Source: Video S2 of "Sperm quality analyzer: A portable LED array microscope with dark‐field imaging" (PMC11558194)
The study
The authors build a small, low-cost microscope whose light source is a programmable LED array, and write software (LabCASA) to track swimming human sperm and measure their motility. Different LED patterns give different kinds of image contrast.

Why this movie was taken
It is one of a set showing sperm under different illumination patterns (bright field, dark field, the two combined, and Rheinberg). Here only the third ring of LEDs is lit, for dark-field imaging with a 10× objective. Patient sperm were purified by swim-up, diluted in fertilization medium and placed in a counting chamber 10 µm deep. No stain or fluorescent marker is described; in dark field, grey-level brightness comes from light scattered by the sample. Single panel, labelled "DF imaging". The printed clock runs from 0.03 to 0.93 s over 28 frames, about 0.033 s apart. Scale bar 20 µm. The temperature for this clip is not stated.

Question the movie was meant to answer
How do swimming sperm appear in dark field, and how suitable are such images for picking out and following individual sperm?

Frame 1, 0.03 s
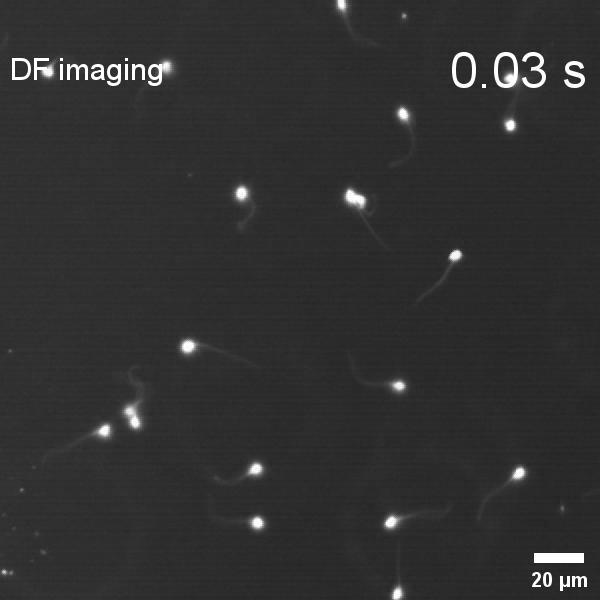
These are human sperm, cells stripped down to deliver a paternal genome. Each head packs protamine-condensed DNA into a dense body a few micrometres long, which scatters light strongly, while the flagellum is so thin that it scatters little. From other work, dynein motors slide the axoneme's microtubule doublets against each other, and regulated sliding becomes bends that travel from the mitochondria-bearing midpiece toward the tip, pushing the cell head-first. ATP comes from glycolysis along the tail and from midpiece respiration. Swim-up selects cells that can swim out into clean medium, so most here are probably motile, and the 10 µm chamber keeps their paths nearly flat. The clip tests whether scattering alone lets each cell be found and followed.

About twenty sperm are spread out with heads pointing in many directions, so no shared orientation is evident. Their flagella hold different shapes, from nearly straight to strongly hooked, as expected if cells beat independently and are caught at different phases. Only about 20–30 µm of most tails shows, short of the usual 45–50 µm, because the thin distal part scatters too weakly or lies out of focus. Two pairs of heads touch; they may be crossing or stuck together. One frame cannot show who is swimming.

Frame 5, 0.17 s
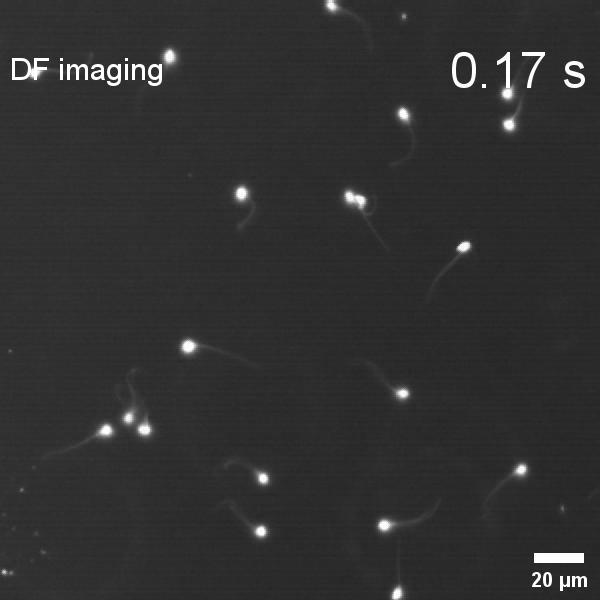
Beating axonemes now separate the motile sperm from the inactive ones. In two neighbouring swimmers low in the field, the flagellum is bowed to one side at first and to the other by 0.13–0.17 s, as expected when the set of doublets being slid by dynein switches. The swing takes about 0.10 s in the lower cell, or roughly 5 Hz if that is half a beat, and at least 0.13 s in the upper one, so no more than about 4 Hz; sampling at 30 frames per second could still disguise a faster beat. Their heads yaw as the tails swing, so the 3–5 µm that many heads cover (about 25–40 µm/s) mixes sideways swing with forward progress.

About six cells, including the touching pair near the centre, keep their head position and nearly the same tail shape. Because their tails are still too, a head stuck to the glass is not enough to explain it; their dynein is probably inactive through damage or lack of ATP, although a weak or slow beat could go unseen in so short a time. One sperm at lower left flexes its tail yet barely advances, so it may be tethered.

The lower-left touching pair separates, so those cells were only passing.

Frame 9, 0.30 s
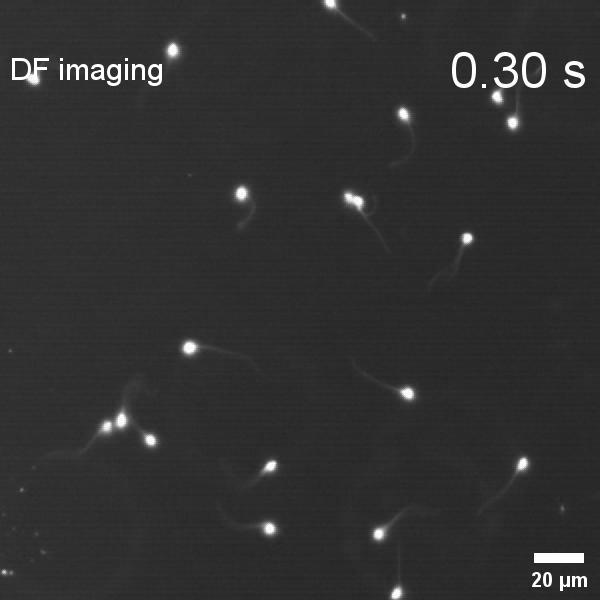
The active axonemes pass fresh bends down their tails, and each reversal of the bend turns the head. In the lower of the two neighbouring swimmers, the tail changes from an arch through an S to the opposite curve by 0.23–0.30 s. In this sequence the part near the head bends first and the outer part follows, which supports a beat near 4–5 Hz. A beat of 15–30 Hz sampled this way would appear to run backward, from tip to head.

The upper neighbour's head swings by roughly 80° and travels about 6 µm, then looks narrower as its tail fades. Human sperm heads are flattened, so this cell may be rolling edge-on as its beat leaves the focal plane, though smear from the fast swing could add to the effect. Most other swimmers advance only 2–5 µm (about 20–35 µm/s), still including yaw. At lower left, one of the cells that had just parted now closes on its left-hand neighbour, from about 11 to 6.5 µm between head centres.

In the central pair, the long-tailed sperm bends its tail near the head at 0.23–0.27 s and straightens it again, so its axoneme is active, while its partner's curled tail keeps its shape. That partner and three single cells remain unchanged, supporting inactive dynein. Left of centre, a sperm whose head hardly moves flexes its outer tail; it may be weakly active or tethered. The inert group is now about four.

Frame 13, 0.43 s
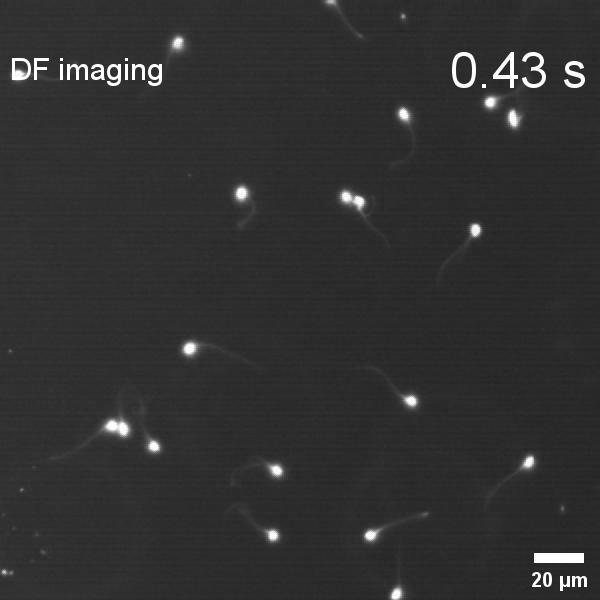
The axoneme of the long-tailed sperm in the central pair keeps beating: its tail kinks near the head, sweeps into an arch by 0.40 s and nearly straightens by 0.43 s. The two heads move apart by only 1–2 µm, so it is probably beating while stuck to its partner, whose curled tail keeps its shape. The inert group is still about four.

In the upper-right pair, the lower sperm swings its head about 4 µm toward its neighbour as its tail swings out to one side, then back as the tail crosses over, ending within 2 µm of its start. Its flagellar force is going mostly into yaw; its narrow head at the end may mean rolling too, or smear from the swing.

Freer swimmers advance roughly 2.5–4.5 µm. Low in the field, the upper neighbour's tail comes back into view and reverses its bend, about 0.3 s after the same reversal near 0.12 s. That full cycle puts its beat near 3 Hz, slower than its lower neighbour's. At lower left, the two approaching heads overlap by 0.40 s and are only partly resolved at 0.43 s, about 5 µm apart, a contact that could make a tracker swap identities.

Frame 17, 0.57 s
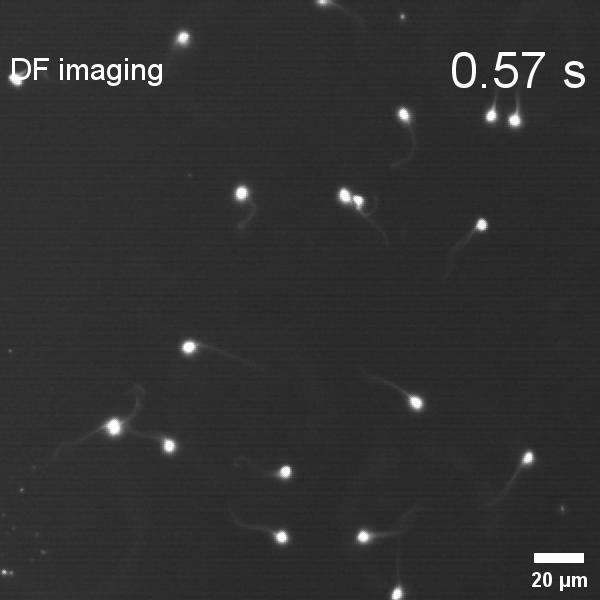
Bends running down the axoneme are leaving the focal plane as well as swinging within it. In the two low neighbours, a bright spot appears where the outer tail probably turns along the optical axis, at 0.47 s in the lower cell and 0.53 s in the upper. That lag of about 0.07 s suggests each keeps its own beat phase despite swimming side by side. Each head advances about 3.5 µm.

The fastest sperm, beside the lower-left cluster, covers about 6 µm (roughly 45 µm/s, yaw included) as its tail swings in behind it. In the upper-right pair, the upper sperm turns and moves about 5.5 µm, ending parallel to its partner, which yaws with almost no net progress.

The two lower-left heads merge again while their tails flex on opposite sides. My reading of a simple crossing now looks less certain: they may be adhering, or pushing against each other. The inert cells keep their shapes.

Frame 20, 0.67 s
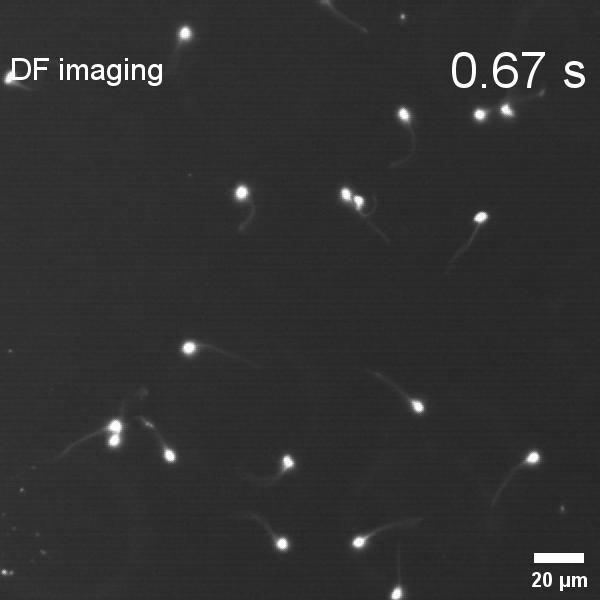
At this scale inertia is negligible, so the forces and torques on the whole swimming cell must balance; drag on the head answers the sideways push of the flagellum, and the head swings opposite to the tail. In the two low neighbours, the upper tail sweeps down as its head rises about 4 µm, while the lower tail sweeps up as its head drops about 2.5 µm. Their heads diverge, which fits the separate beat phases noted earlier.

In the upper-right pair, both tails swing the same way by roughly 70–80° and both heads shift about 5 µm. Shared flow may contribute, but one swing cannot show coupling. The right-hand head is slim at 0.60 s and round again by 0.63 s. Rolling of this flattened head is a likely cause, but the head is also moving about 3 µm per frame along its long dimension then, so smear may exaggerate the change.

At lower left, one of the merged heads emerges about 6 µm beyond its partner, trailing its tail, which revives the crossing explanation, though they still touch. The hooked-tail cell, the bottom-edge cell and the curled-tail partner in the central pair hold their shapes; a single curled-tail sperm left of the central pair starts to open its tail slightly.

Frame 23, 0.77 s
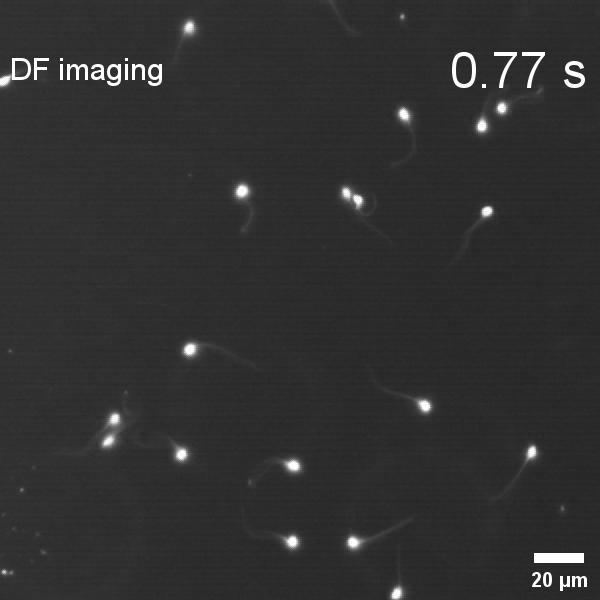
The beat now carries the lower-left pair past each other, which largely answers the adhesion question I had left open. Each flagellum trails over or beside the other cell's head, so they face opposite ways. A gap opens by 0.73 s, and by 0.77 s the head centres are about 9 µm apart, up from 6 µm. This is a crossing, though brief sticking cannot be excluded.

Propagating bends are clear in the two low neighbours. The upper tail straightens at 0.70 s and bows the opposite way by 0.77 s, about 0.33 s after its matching reversal near 0.42 s, so its beat is again near 3 Hz. In the lower cell, the part nearest the head straightens while a bend of opposite sign sits farther out. These heads advance about 2.5 and 4 µm.

In the upper-right pair, the right-hand head swings out and returns while its partner drops about 4.5 µm. Their tails end pointing different ways, weakening the case for coupling.

The single curled-tail sperm left of the central pair now uncurls: its tail swings by roughly 15–20° near the head and the outer part turns the opposite way, while its head shifts only about 0.5 µm. Its dynein was therefore probably working all along, weakly or slowly, in a cell that may be tethered. That leaves three inert cells: the hooked-tail cell, the bottom-edge cell and the curled-tail partner in the central pair.

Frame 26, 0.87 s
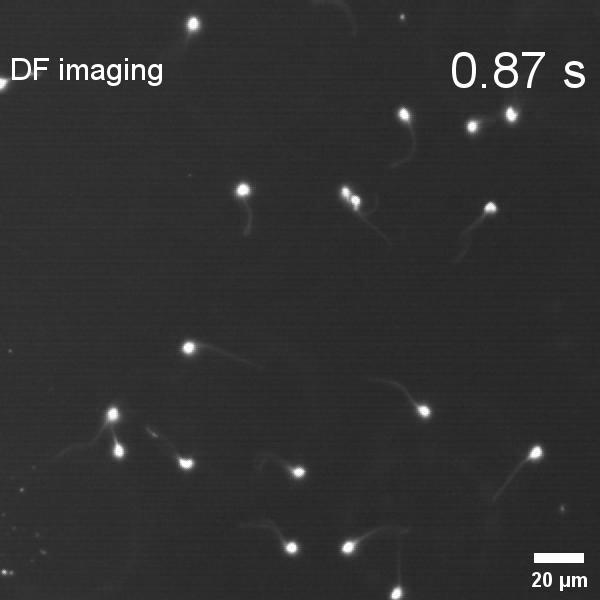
The motile sperm complete another bend reversal, and the lower-left pair finishes its crossing. The lower cell's head moves about 6 µm away as its tail sweeps back across its partner's head, widening the gap between head centres from 9 to 15 µm. Part of that step is yaw, but the gap grows in every frame, which further weakens adhesion.

In the lower of the two low neighbours, the bend near the head reverses by 0.87 s, and a sperm to the right of centre does the same. Since its earlier matching reversals recur about every 0.23 s, the lower neighbour's beat is a little over 4 Hz, faster than the upper one's. Their heads move only 2–3 µm.

In the upper-right pair, the heads separate from about 11 to 16 µm; the left head moves steadily away as its tail swings toward its partner, the expected counter-motion. Two other swimmers' heads turn crescent-shaped with the hollow facing the tail. A head yawing quickly about its neck during one exposure would smear into such an arc, though rolling or tilting could also contribute.

The two weakly moving sperm left of centre alter tail curvature with almost no head movement: the uncurling tail straightens further, and the straighter tail flexes by about 10°. Weak beating or tethering would explain both. The hooked-tail cell above centre and the bottom-edge cell remain inert.

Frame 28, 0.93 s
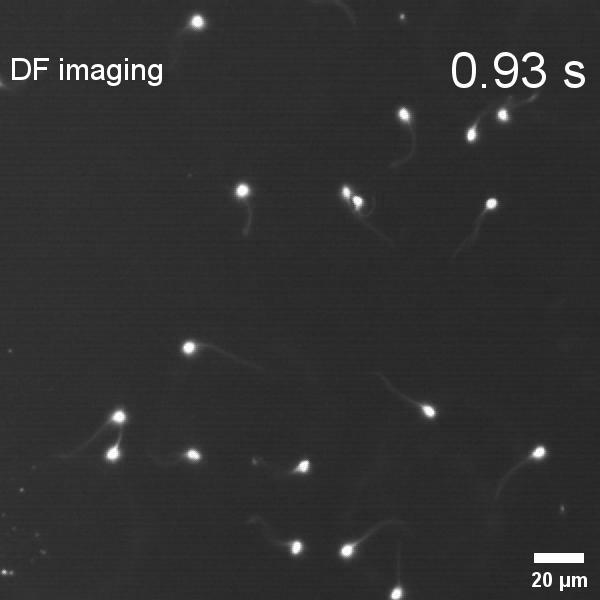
Dynein-driven bends keep reversing to the end of the clip, and the heads answer with yaw. In the upper low neighbour, the tail goes from an arch through straight to the opposite bow in 0.07 s while the head moves about 3 µm. Its whole cycle lasts about 0.33 s, so the bend flips quickly and then stays on one side for longer. A bright spot returns in its outer tail, probably where it turns along the optical axis.

The two crescent-shaped heads become compact within 0.03 s, which rules out a fixed abnormal head shape and fits a momentary yaw smear, with rolling or tilting still possible.

The lower-left pair stops separating: the heads swing about 2.5 µm in opposite directions, but stay about 15 µm apart. Yaw therefore accounts for this last step, whereas the crossing itself stands. The upper-right heads likewise close from about 16 to 15 µm.

The hooked-tail and bottom-edge cells remain inert. Bright heads make most cells easy to follow, but yaw exaggerates instantaneous speed, and faint tails limit beat analysis.

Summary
Each human sperm is a self-powered swimmer. From other work, dynein slides the axoneme's microtubules using ATP, making bends that travel down the flagellum and push the head forward. From 0.03 to 0.93 s, most cells swam in independent directions, and the heads yawed against their tails. Each axoneme kept its own rhythm: six swimmers with a clear cycle beat at about 3–5 Hz, including two neighbours side by side at about 3.0 and 4.2 Hz, and two others may have reached 6–9 Hz. Individual bend flips took 0.07–0.17 s. Between the first and last frames, about ten swimmers gained roughly 11–27 µm net (13–30 µm/s), less than the step-to-step speeds, which include yaw. The six periodic swimmers gained about 3–7 µm per beat.

Two lower-left cells met by 0.30 s, overlapped at 0.40–0.57 s and had crossed by 0.77 s. Two cells left the field, leaving 18 of 20 heads in view. Others flexed their tails but made little progress, including the lower cell of the upper-right pair (about 5 µm). Three look inert throughout: the hooked-tail cell, the bottom-edge cell and the curled-tail partner in the central pair. A single curled-tail sperm looked inert until about 0.6 s, then uncurled, so a short clip can undercount live axonemes.

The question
The movie answers this partly. Sperm heads appear as compact, strongly scattering bodies on a dark background, so nearly every cell can be found throughout the clip, apart from two that start behind the printed labels. Net paths are easy to read for separated cells, such as the two low neighbours. Debris scatters too, but is mostly smaller and fainter. Following fails where heads touch: the lower-left pair becomes one spot at 0.57 s and separates by 0.77 s, so a tracker could swap identities. Tails are visible mainly near the head and fade when out of focus, which limits beat analysis. The set's bright-field clip also shows heads clearly against a smooth background, but in a different field, and there is no LabCASA overlay here, so tracking accuracy and relative advantage are untested.

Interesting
1. The beat seems slow. Tethered human sperm at 37 °C beat at about 20 Hz (PMC5680276), against about 3–5 Hz here. Undersampling at 30 frames per second is an unlikely reason: the bends run from head to tip, whereas a 15–30 Hz beat would appear to run backward. A cool sample or low energy supply is more likely, and rolling may also alter the apparent rhythm in projection. I am fairly sure of the apparent rates, less of the cause. Film at 200 frames per second or more, at 25 and 37 °C.

2. Bright spots in outer tails (for example at 0.47–0.57 and 0.93 s) and tails that fade in and out suggest a three-dimensional beat, even in a 10 µm chamber. In other work, free human sperm at 37 °C roll about eight times per second (PMC8249298). Heads here also narrow, widen and turn crescent-shaped, but often while swinging fast, so smear within one exposure may explain part of it. I am fairly confident of out-of-plane motion, but not of full rotation. Fast, short-exposure multi-plane imaging in chambers of different depth would test this.

3. Two cells left of centre change tail shape while their heads barely move, whereas the hooked tail never changes. The first two may be tethered or weakly powered, and the third damaged or short of ATP. The behaviours are clear; their causes are guesses. Gentle flow would test tethering, viability dye would test damage, and demembranating cells and adding ATP would test whether their axonemes can beat.

